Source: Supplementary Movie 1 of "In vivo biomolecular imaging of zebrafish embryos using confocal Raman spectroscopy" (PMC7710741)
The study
The authors develop confocal Raman imaging, which maps molecules from laser light scattered by unlabelled tissue, for whole fixed and living zebrafish embryos.

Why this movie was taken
It belongs to a test of how living embryos tolerate imaging with a 785 nm laser (85 mW). It shows an embryo at 3 days post-fertilization before any Raman scan; a companion movie was taken after three consecutive scans. The study uses the TraNac line, which lacks iridophore and melanophore pigments. The embryo was alive, anaesthetised in MS-222 and mounted in low melting point agarose under E2 water. Single bright field view, no fluorescent marker: colours are not reporters. It is a screen recording of the microscope software, so parts of the window are visible; the red square and red circle are overlays whose meaning is not stated. The planned scans cross the dorsoventral axis, including muscle and the caudal artery and vein. Such videos lasted about 30 s; no clock is printed. Scale bar 90 µm.

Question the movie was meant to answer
What do the embryo's tissue and blood circulation look like before laser scanning, as a baseline for comparison with afterwards?

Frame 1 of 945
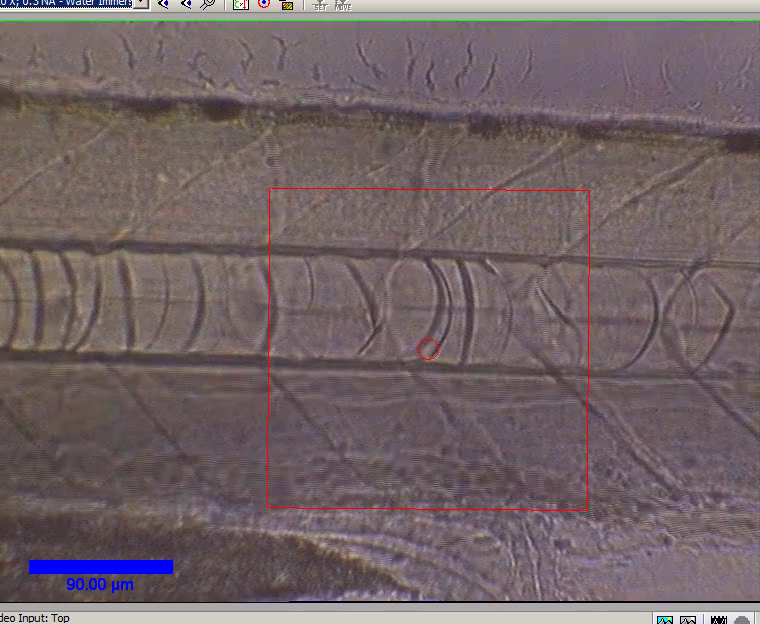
This is the trunk-tail junction of a living 3-day zebrafish, where a stiff notochord, segmented swimming muscle and the main axial vessels lie together. The notochord is a hydrostatic rod: large, fluid-filled vacuolated cells press against a surrounding sheath, and their thin boundaries appear as arcs crossing a column about 65 µm wide. Oblique myosepta divide the muscle into chevrons whose points face the head, which fits the yolk extension tapering away tailward below, with what is probably the hindgut and vent just beyond it. The spinal cord should lie just above the notochord, overlain here by muscle.

At this age the heart normally drives red cells tailward through the artery beneath the notochord, and they return headward in the vein ventral to it. The pale lines under the notochord probably include vessel walls, but one still cannot reveal flow. Without melanophores and iridophores, the tissue is clear enough to follow blood cells without labels; this also limits light absorption by pigment during the later 785 nm scans.

Before laser exposure, the embryo looks structurally sound: notochord cells remain distended, the sheath is unbroken, and the muscle is translucent with sharp septa, without obvious opacity or swelling. Whether circulation is equally healthy must come from movement in later frames.

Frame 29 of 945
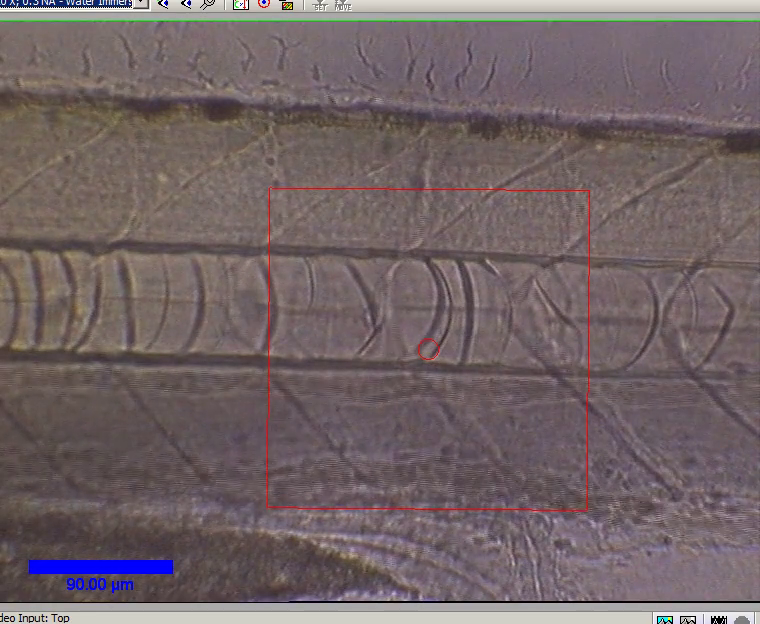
The heart is driving blood both ways along the trunk: red cells run tailward in a strip just under the notochord and headward in a stronger strip just above the yolk extension, identifying artery and vein. Each video frame merges two half-images taken about 20 ms apart, so moving cells look combed and their shift gives direction and speed. If playback is real time, arterial cells range from about 0.25 to 0.5 mm/s and venous cells from about 0.37 to 0.5 mm/s within this second, as expected for a pulse that is damped before reaching the vein.

In the dorsal muscle, small bodies along a thin vertical line move ventrally at roughly 0.13 mm/s. They are probably red cells in an intersegmental vessel. A dark, round body about 6 µm across sits against that vessel and does not move with them.

Notochord boundaries and muscle septa hold position. The still muscle fits MS-222, which blocks the sodium channels behind nerve and muscle firing and, at low to moderate doses, leaves heart rate fairly steady (PMC1955438).

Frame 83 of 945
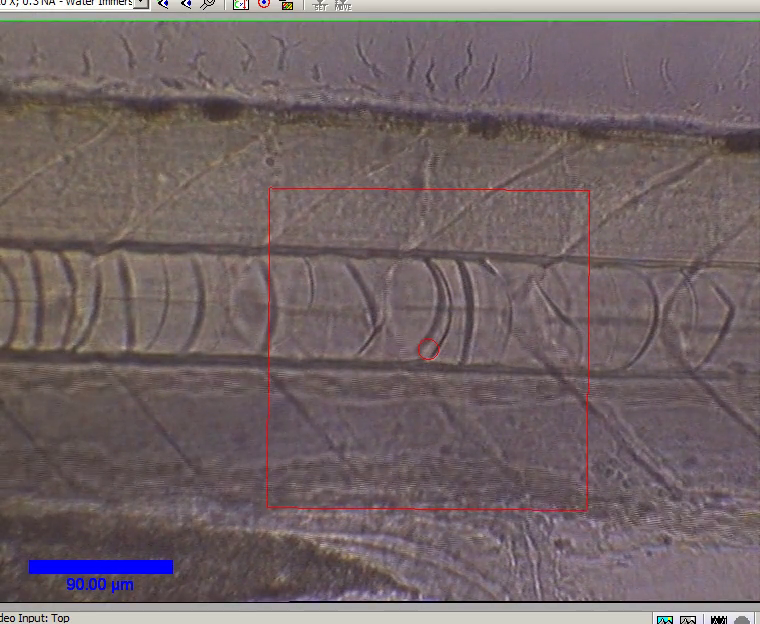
The heart delivers about five beats in this 1.8 s interval, close to 2.75 per second, and each one is felt in both main vessels. Arterial cells surge tailward at up to about 0.6 mm/s and then slow to near 0.2 mm/s, while venous cells running headward vary only between about 0.37 and 0.5 mm/s. The changing strength of the combing is therefore mostly the heartbeat caught at different phases.

In the first intersegmental vessel, closely spaced red cells keep passing ventrally at about 0.12 mm/s. The conspicuous dark body there is not one of them: it stays at the same place beside the lumen while cells stream past. It could be a perivascular cell or a cell lodged outside the stream.

About one segment headward, a single elongated dark cell lies crosswise at the dorsal end of a much emptier intersegmental vessel. It hardly moves, so flow into that branch is probably very weak.

The notochord and muscle show no movement.

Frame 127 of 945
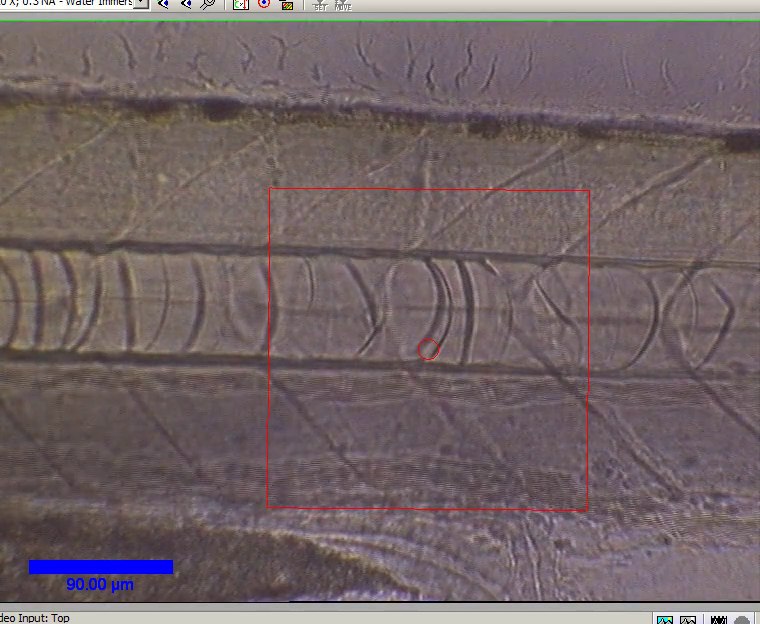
A single red cell is being drawn into a nearly empty intersegmental vessel, about one segment headward of the first. It had lain crosswise at the vessel's dorsal end; within this interval it turns lengthwise and starts down through the dorsal muscle, covering about 20 µm by the end. Its elongated outline, roughly 4 by 9 µm, fits a flattened red cell aligned with a narrow lumen. Its slow pace suggests a small pressure difference along this branch, or a constriction at its entrance.

The first intersegmental vessel behaves quite differently. Red cells follow one another ventrally at about 0.12 mm/s, without stalling, past the dark body that remains fixed beside it. Similar vertical lines lie about one muscle segment (roughly 90 µm) apart, matching the one-per-segment layout of these vessels.

The artery and vein carry on in opposite directions through about four beats. Small round bodies between them stay put; they may be blood-forming or stromal cells, since hematopoietic tissue occupies the caudal region at this age. Notochord and muscle are undisturbed.

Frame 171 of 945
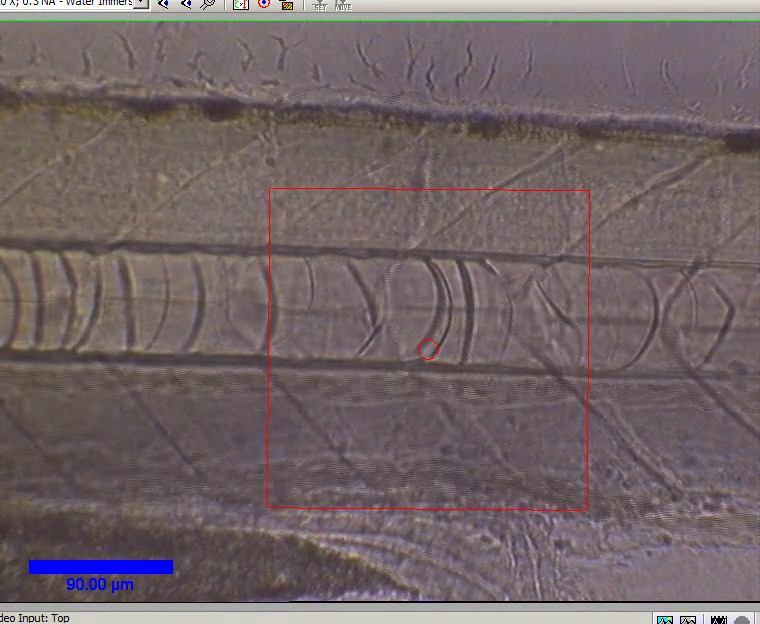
The lone red cell in the headward intersegmental vessel keeps descending, by about 28 µm in this second and a half, or roughly 20 µm/s. That is several times slower than the cells in the next vessel tailward, which pass ventrally at about 0.1 mm/s. Neighbouring vessels of similar length therefore carry very different flow. A narrower lumen or an incomplete connection in the headward vessel could each explain this, and bright field cannot separate them.

Flow in the main vessels is pulsed rather than faltering. Over about four beats, arterial cells swing between roughly 0.2 and 0.5 mm/s while venous cells stay within about 0.36 to 0.5 mm/s, so views that happen to fall late in a beat look sharper and less combed.

The dark body beside the first intersegmental vessel has been present all along. Cells crossing or abutting it change its outline, which can mimic arrival and departure.

Notochord boundaries and septa hold position, so the muscle stays quiet while perfusion persists.

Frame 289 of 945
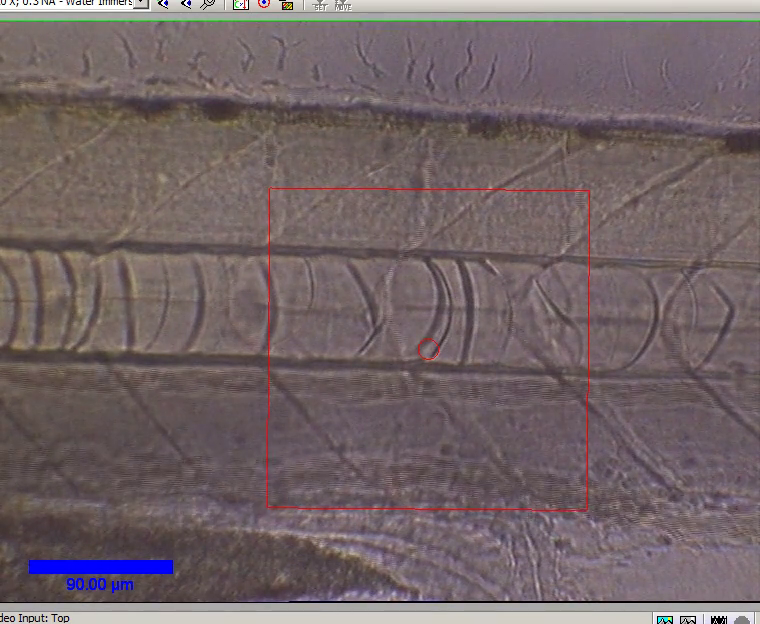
Blood reaches the dorsal muscle through one type of intersegmental vessel and leaves through another. In the second vessel, one segment tailward of the first, combing along the muscle stretch and the curved path beside the notochord shows cells racing dorsally from the artery at about 0.37 mm/s, so it is acting as an arterial branch, as it has from the start. In the first vessel cells descend at about 0.12 mm/s, pass beside the artery and continue to the vein, so it is acting as a venous branch. By 3 days zebrafish trunks normally carry nearly equal numbers of the two (PMC6294260).

The lone cell in the headward vessel speeds up to about 35 µm/s and passes out of the dorsal muscle at the notochord's upper edge, showing that this branch is open although nearly empty. Near the end, a short stretch of the first vessel's dorsal part becomes pale, probably a plasma gap between trains of red cells.

The heart keeps near 2.76 beats per second. Bodies beside the vein, muscle and notochord remain still.

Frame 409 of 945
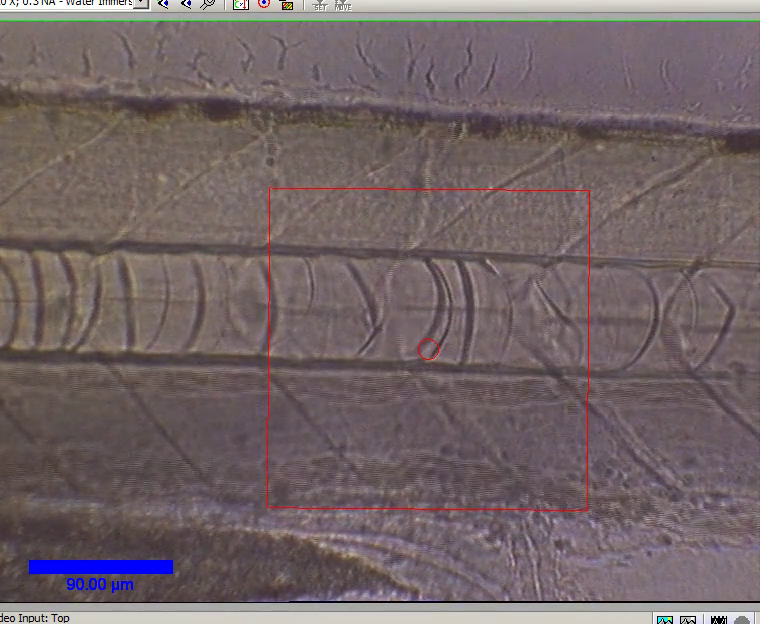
Red cells travel through the venous branches in trains separated by plasma, and the train structure itself shows steady flow. The pale gap that opened in the dorsal part of the first intersegmental vessel reaches the level of the notochord about one second later, which gives roughly 0.1 mm/s ventrally and matches the speed of the cells around it. A stalled or rocking column would not carry a gap along in this way. The dark body beside that vessel stays at its level as before, so it does not mark a paused red cell.

In the most tailward intersegmental vessel in view, red cells also descend, at about 0.13 mm/s. A crowded train passes early in the interval and a sparse stretch of about half a second follows near 12 s. The second vessel keeps carrying blood dorsally from the artery.

The artery and vein continue in opposite directions at about 2.8 beats per second, with no drift in speed. The bodies beside the vein, the notochord and the muscle are unchanged.

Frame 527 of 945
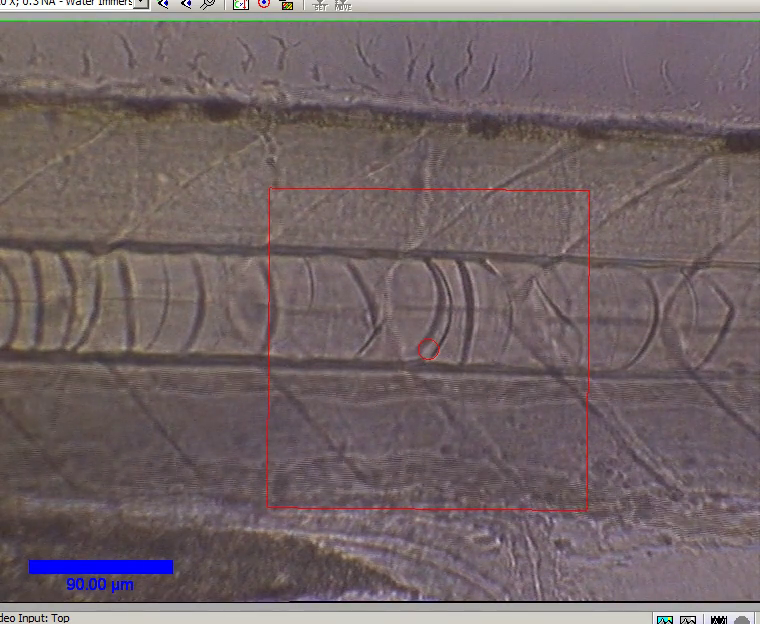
The small-vessel loop can be followed from artery to vein. Cells climb the second intersegmental vessel, turn headward along the vessel at the dorsal edge of the trunk, which is the dorsal longitudinal anastomosis, and descend the first intersegmental vessel at about 0.12 mm/s toward the vein. This arrangement lets one artery perfuse each muscle segment and return the blood within about a segment's length, driven by the pressure difference between the two axial vessels.

Cells pass down the first vessel throughout, with no pause. The round body beside it stays fixed; its clear or blurred appearance depends on whether a red cell is crossing next to it and smearing the image.

Over about eleven beats, arterial speed swings between roughly 0.2 and 0.55 mm/s and venous speed between about 0.36 and 0.5 mm/s, the same ranges as before. The heart therefore shows no slowing under MS-222 so far, at close to 2.77 beats per second.

The bodies beside the vein, notochord cells and muscle septa all hold position, leaving blood as the only tissue clearly moving.

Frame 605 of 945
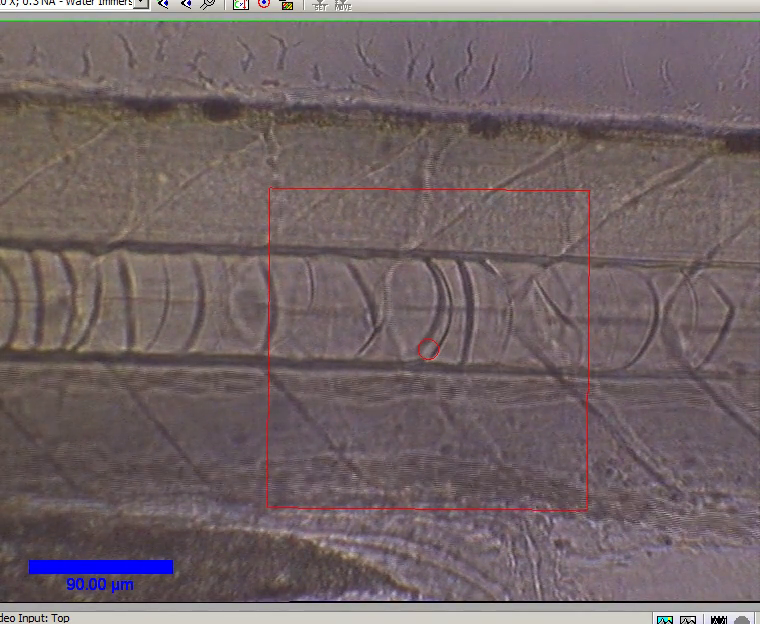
A further vessel is supplying the gut region. Along the dorsal margin of the yolk extension and hindgut, red cells move tailward at about 0.11 mm/s, sometimes as single elongated cells, in a thin vessel that bends dorsally to meet the axial vein near the vent. It probably belongs to the subintestinal network, whose artery and vein serve the gut at this stage in other embryos (PMC4689221); bright field cannot say which of them it is.

The first intersegmental vessel keeps passing red cells ventrally at about 0.12 mm/s, without the stalls that its fixed neighbouring body might suggest. A short paler stretch is one of the plasma gaps that separate trains of cells. The second vessel continues to carry blood dorsally in pulses.

The artery and vein run in opposite directions through about seven beats at an unchanged rate. The dark body at the vein's dorsal edge stays fixed while adjacent blood streams past, strengthening its reading as a resident or adherent cell. Muscle and notochord are unchanged.

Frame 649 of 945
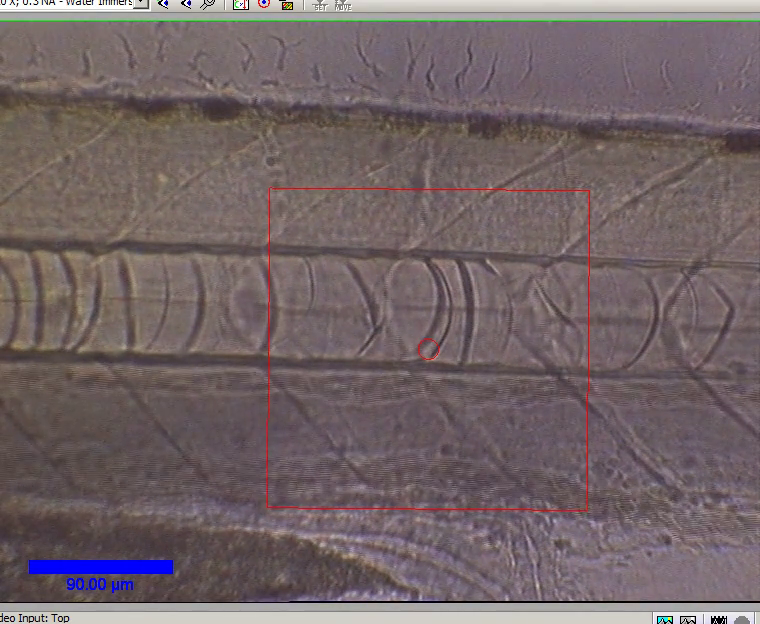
The pulse is strong on the arterial side and weaker in the venous return. Over about four beats, arterial cells change speed roughly twofold, from about 0.24 to 0.54 mm/s, whereas cells in the vein vary only from about 0.37 to 0.5 mm/s. In other embryos, flow in the dorsal aorta and arterial intersegmental vessels is likewise strongly pulsed and that in the cardinal vein and venous intersegmental vessels more even (PMC6294260); resistance in the small vessels and stretch of their walls probably absorb much of the pulse.

The second intersegmental vessel fits its arterial role: cells move dorsally and its combing comes and goes as they speed up and slow down with each beat. The first, venous vessel carries its cells ventrally at about 0.11 mm/s throughout.

The dark round body beside the first vessel is unchanged. It did not enter during this interval, so it says nothing about refilling.

Muscle, notochord and the bodies near the vein hold position.

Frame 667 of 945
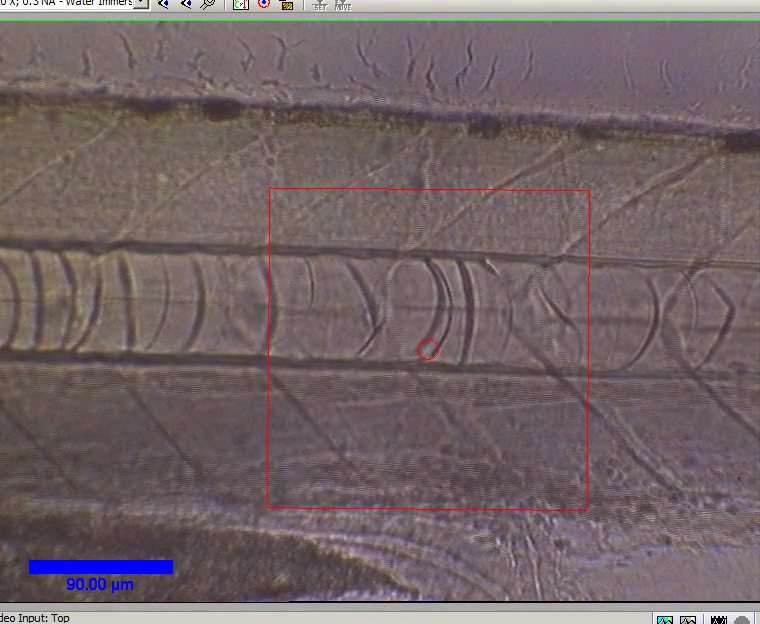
The circulation does not change in this half second, which spans only about two heartbeats. Arterial blood moves tailward, venous blood headward, and red cells continue ventrally through the first intersegmental vessel at close to their earlier speed.

The dark body beside that vessel remains in place, a little less distinct as cells pass it, so nothing has given way or cleared. The dark body at the vein's dorsal edge is also still present at the same spot, with the same outline, which supports a cell that is resident or firmly attached rather than one carried in the blood.

The second vessel keeps its curved course beside the notochord and carries cells dorsally, its combing coming and going with the beat. Notochord cells and muscle are unchanged.

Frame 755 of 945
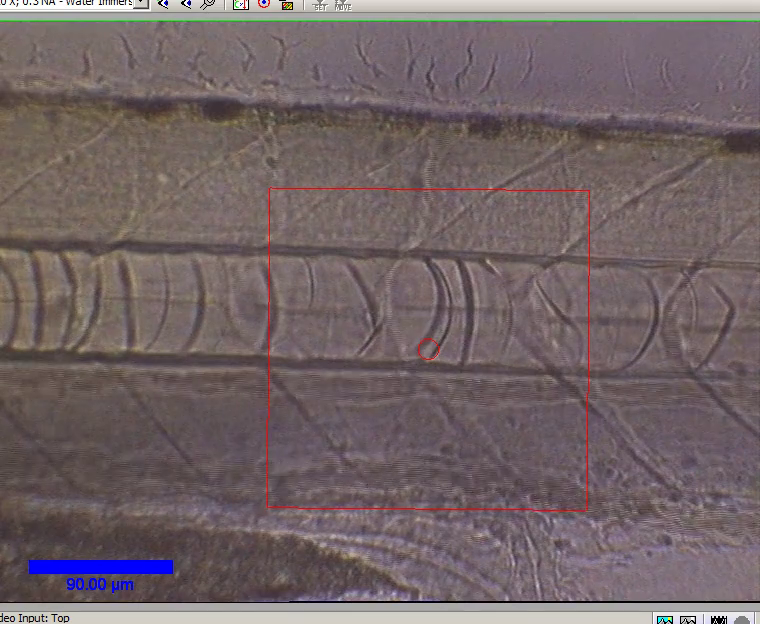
Red-cell supply to the second intersegmental vessel briefly thins while the vessel stays open. Late in this interval its path beside the notochord turns smooth and pale for a few tenths of a second at a time, and combing then returns. These are probably plasma-rich gaps: where a narrow branch leaves the artery, red cells enter unevenly even when the heart beats regularly. Cells that do pass still move dorsally at about 0.35 mm/s.

The first vessel continues to drain ventrally at about 0.11 mm/s. Its round neighbour stays where it was, so no cell has been lost and regained at that level.

The heart delivers about eight beats at 2.75 per second, with arterial and venous speeds unchanged. The dark body between artery and vein stays in place while blood moves beside it, favouring a resident or adherent cell. Notochord and muscle remain still.

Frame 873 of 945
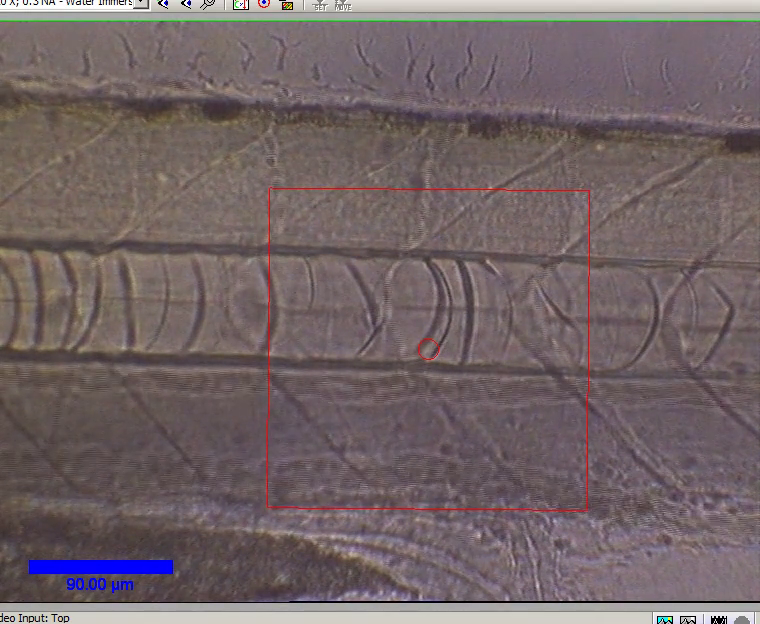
Perfusion stays steady for about eleven more heartbeats, with the variation lying in how red cells are spaced within the small vessels. In the most tailward intersegmental vessel the dorsal stretch is nearly free of cells for about 0.7 s early in the interval, and then further trains descend at about 0.13 mm/s. The first vessel has a shorter thin patch near 28 s but otherwise carries its cells ventrally at about 0.12 mm/s.

The second vessel carries blood dorsally from the artery at about 0.37 mm/s. The dark patch beside its dorsal stretch was already there and does not move, so it is background tissue rather than a cell that has arrived.

Arterial speed swings between about 0.2 and 0.5 mm/s with each beat, and the vein remains more even, at 0.36 to 0.5 mm/s. The softening and return of arterial streaking are this pulse, sampled at different phases.

The dark body between artery and vein holds position throughout, favouring a resident or adherent cell. Muscle and notochord remain undisturbed.

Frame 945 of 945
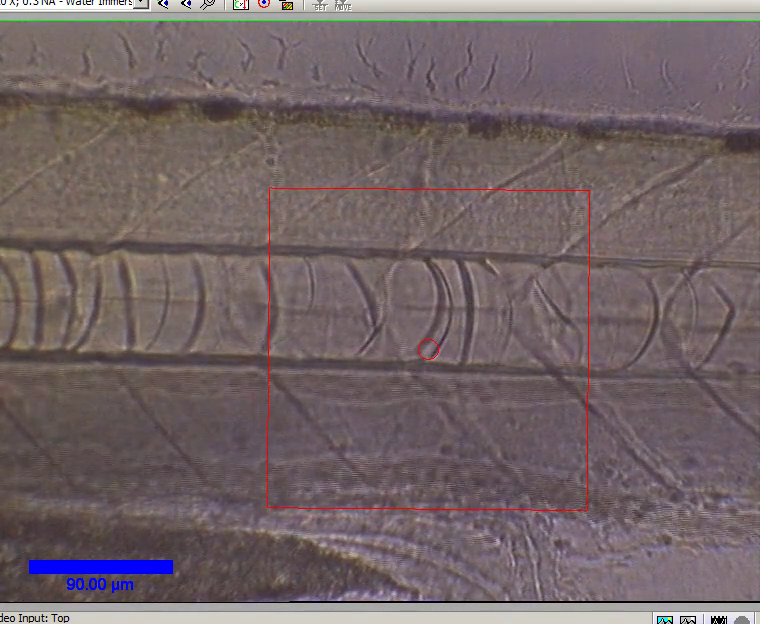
Circulation persists to the end with the same pattern as at the start: tailward in the artery, headward in the vein, dorsally in the second intersegmental vessel and ventrally in the first. About six to seven beats pass here, and the rate near 2.8 per second, about 166 per minute over the whole recording, is not far from the 186 per minute reported for 3-day embryos in another study (PMC9251365). The dark patch beside the second vessel has not cleared; only the combing of passing cells varies.

The dark body beside the first vessel and the one between artery and vein have kept their places for the whole recording, so both are probably resident or adherent cells.

The pre-scan baseline is thus distended notochord cells, clear and quiet muscle, pulsed arterial flow at about 0.2 to 0.6 mm/s, steadier venous flow near 0.4 mm/s and continuous intersegmental loops. Brief plasma gaps and one nearly empty vessel already occur without laser scanning, so neither would by itself show damage afterwards; lasting stasis, a slower heart or opaque muscle would be more telling.

